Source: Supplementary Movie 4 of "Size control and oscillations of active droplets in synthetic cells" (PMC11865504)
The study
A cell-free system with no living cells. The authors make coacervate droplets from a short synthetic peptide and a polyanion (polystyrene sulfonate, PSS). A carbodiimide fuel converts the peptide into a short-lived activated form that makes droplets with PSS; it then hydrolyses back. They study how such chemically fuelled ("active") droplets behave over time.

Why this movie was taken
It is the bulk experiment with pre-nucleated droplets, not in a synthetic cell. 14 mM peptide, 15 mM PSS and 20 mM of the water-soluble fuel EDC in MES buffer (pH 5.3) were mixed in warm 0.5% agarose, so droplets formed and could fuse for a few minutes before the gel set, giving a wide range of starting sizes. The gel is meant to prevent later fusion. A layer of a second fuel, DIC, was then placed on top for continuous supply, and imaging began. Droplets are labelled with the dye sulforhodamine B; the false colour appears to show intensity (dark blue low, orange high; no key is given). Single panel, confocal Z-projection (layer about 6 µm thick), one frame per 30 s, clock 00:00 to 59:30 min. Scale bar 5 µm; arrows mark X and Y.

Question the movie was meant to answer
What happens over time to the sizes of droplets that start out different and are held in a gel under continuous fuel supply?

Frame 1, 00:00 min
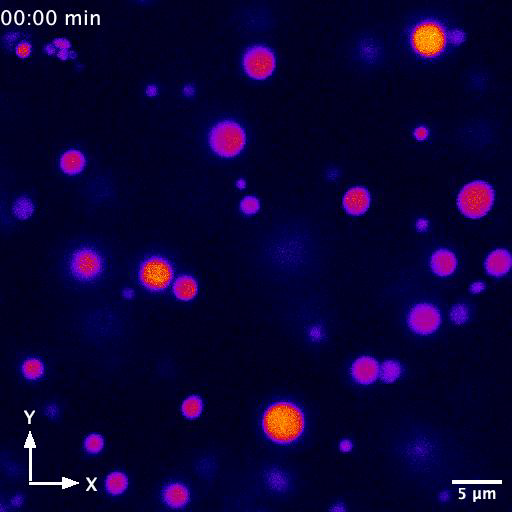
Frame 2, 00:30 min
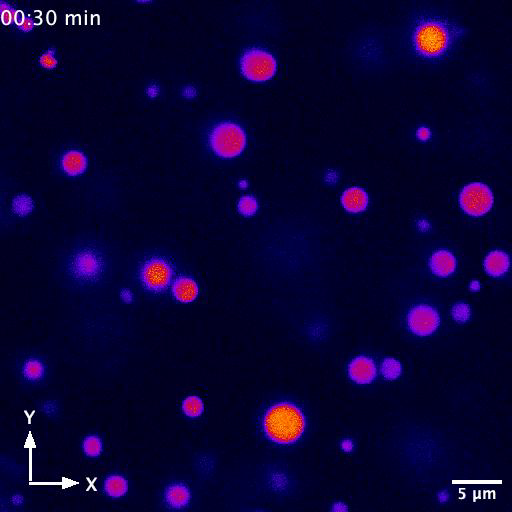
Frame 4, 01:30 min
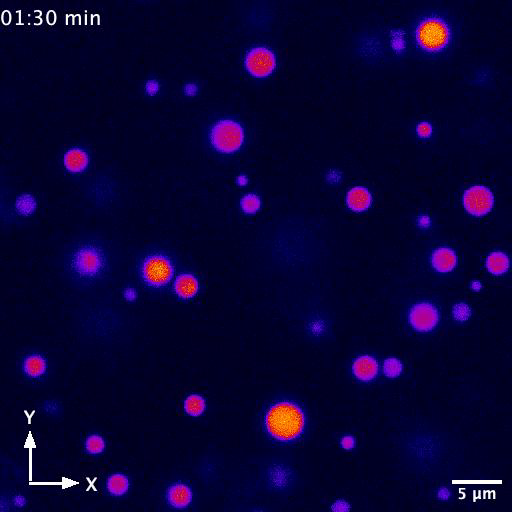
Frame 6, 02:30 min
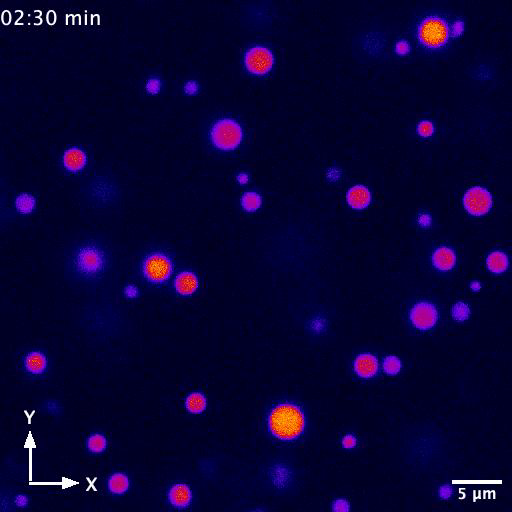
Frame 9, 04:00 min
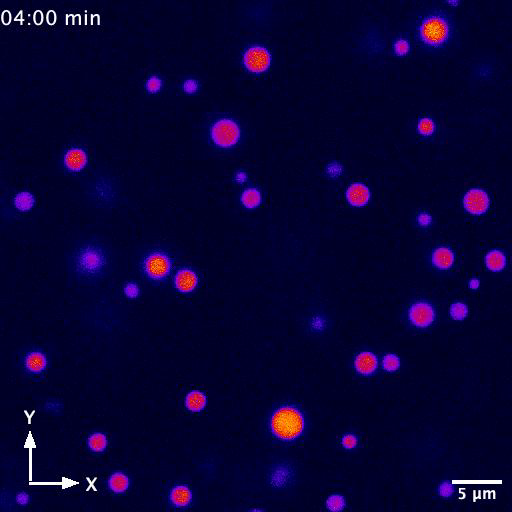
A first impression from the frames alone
The largest droplet keeps, and may widen, its relative lead while the rest of the large class collapses together. Frames: the largest starts about 4.2 µm wide, and several others start at about 3.2-3.8 µm, so its lead is roughly 10-15% over the next ones. It ends near 2.3 µm, while most of the others end near 1.6-1.9 µm, a lead of about 20-30%. Established: if growth rate depended only on radius in one shared medium, sizes should approach each other and trajectories should not separate again. Inference: each droplet may relax to its own target size, set by local supply, neighbours, depth below the DIC layer or composition, so the active population would have no single preferred size. Blur and cutting of some droplets by the edge of the imaged layer could inflate the difference.

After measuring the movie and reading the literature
Fuelled droplets hold individual sizes for 30 minutes
In one movie, 16 well-imaged fuelled droplets in a gel became much more alike in size but then each held its own size for about half an hour, and the droplet that began largest stayed largest although its lead did not grow.

The study asks whether fuelled droplets of different starting sizes, held apart in a gel, correct to one size. The first reader saw the largest droplet keep, perhaps widen, its lead, and proposed individual target sizes. The decisive test, full 3D volumes over several hours, cannot be run on this one-hour projection.

The largest droplet shrinks from 3.73 to 1.84 µm and stays largest. Its lead does not widen: 1.17-fold over the next at the start and 1.12-fold at the end; 1.42 then 1.27 over the other nine large droplets. Only two of five named comparators are clean, since three leave or graze the imaged layer.

The droplets become much more alike, but not identical. All 16 in-layer droplets hold their sizes from about 22 min, between 1.22 and 1.84 µm, with rank preserved (rho 0.98) and a typical shift of 0.018 µm. Among 12 shrinking droplets, 11 relax with a time constant of 5.5-6.5 min to different plateaus; the two growers fitted do not support a common time constant. In 21 of 120 pairs the order reverses. The companion movie of droplets born in gel also shows stable ranks in 33 droplets (rho 0.83), although its mean size drifts down and its spread does not narrow after 30 min.

Several results limit the reading. Plateau size correlates with brightness (rho 0.63), as cutting by the layer would produce, and in only 6 of 21 reversals is the droplet that ends smaller at least as bright as its partner. The largest droplet reverses with none, and after 10 min it hardly departs from a rate law fitted to the others. That law flattens with time, so old differences may simply be frozen. The largest also still shrinks slightly. Its own size is not an optical artefact: its edge is as sharp as the others' and its brightness steady.

The cause is untested. Crowding gives one weak signal among 14 tests, and the largest is not isolated. The paper finds no consistent effect of depth or, at 0.5-1.5%, of agarose on mean size.

The paper partly contains this. Supplementary Fig. 10A draws five traces levelling off at separate radii, and the text reports residual polydispersity of 0.2 while describing a common optimum. Theory that I opened predicts equal volumes in a homogeneous medium. What remains is a modest refinement: a persistent band of individual sizes, either individual targets or frozen differences.

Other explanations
Rivals overlap.
1. Cutting by the imaged layer: shown for 3 of 5 named comparators. Plateau size correlates with brightness, rho 0.63. It may explain much of the spread without the largest (about 35%). It cannot create the largest one's size: edge width 2.0 px against 1.7-2.2, brightness steady at 127, and a maximum projection can only shrink cut droplets.
2. A shared rate law that goes flat: the fitted slope falls from -0.16 to -0.04 per min within 20 min, so late rates may be near zero over a band of sizes, leaving old differences frozen. This needs no individual targets and fits the largest droplet. About 35%.
3. Still converging slowly: the largest loses 0.003 µm/min late, about 0.18 µm/h; two small droplets still grew 0.04-0.05 µm from 22-30 to 52-60 min. About 25%.
4. Composition (trapped polyanion): volume falls 8-fold with brightness 0.97x, against a fixed trapped amount, but the dye does not report polyanion. About 15%.
5. Gel pinning: mean size and polydispersity do not differ significantly at 0.5-1.5% agarose. About 10%.

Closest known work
Nearest, opened: PMC11865504 (source), which already draws separate plateaus in Supplementary Fig. 10A and reports residual polydispersity, interpreted as one common size. What is left as new: rank stability in 16 droplets, the similar time constant of 11 of 12 shrinking droplets, order swaps, and the largest droplet's persistence.
PMC8241490 (opened, passages): theory in which driven reactions stabilise many droplets at the same volume in a homogeneous medium; notes that imposed heterogeneity would be reflected in droplet arrangement. Same mechanism, one size.
PMC10582082 (opened, passages): closely related chemistry; large droplets become shells; coexistence of droplets and shells, not of several radii.
PMC8217494 and PMC9400878: only search openings read; fuel-driven coacervates resisting ripening, and decay independent of volume.
Theory on ranges of stable radii in multi-drop reacting systems is recalled only; it was not found in 8 searches and not opened.

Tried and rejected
Widening lead: not found with two size measures and three comparator sets, except slightly in SD units. Saturation: droplet core near index 150 of 255. Isolation of the largest: neighbour measures rank 9-10 of 18. Brightness as the reason for its size: two other droplets equally bright end at 1.40-1.51 µm, though both had grazed the layer edge. Shared rate law: not cleanly rejected for the largest. Depth below the fuel layer: not testable in a projection. One exponential fit failed (droplet 25).

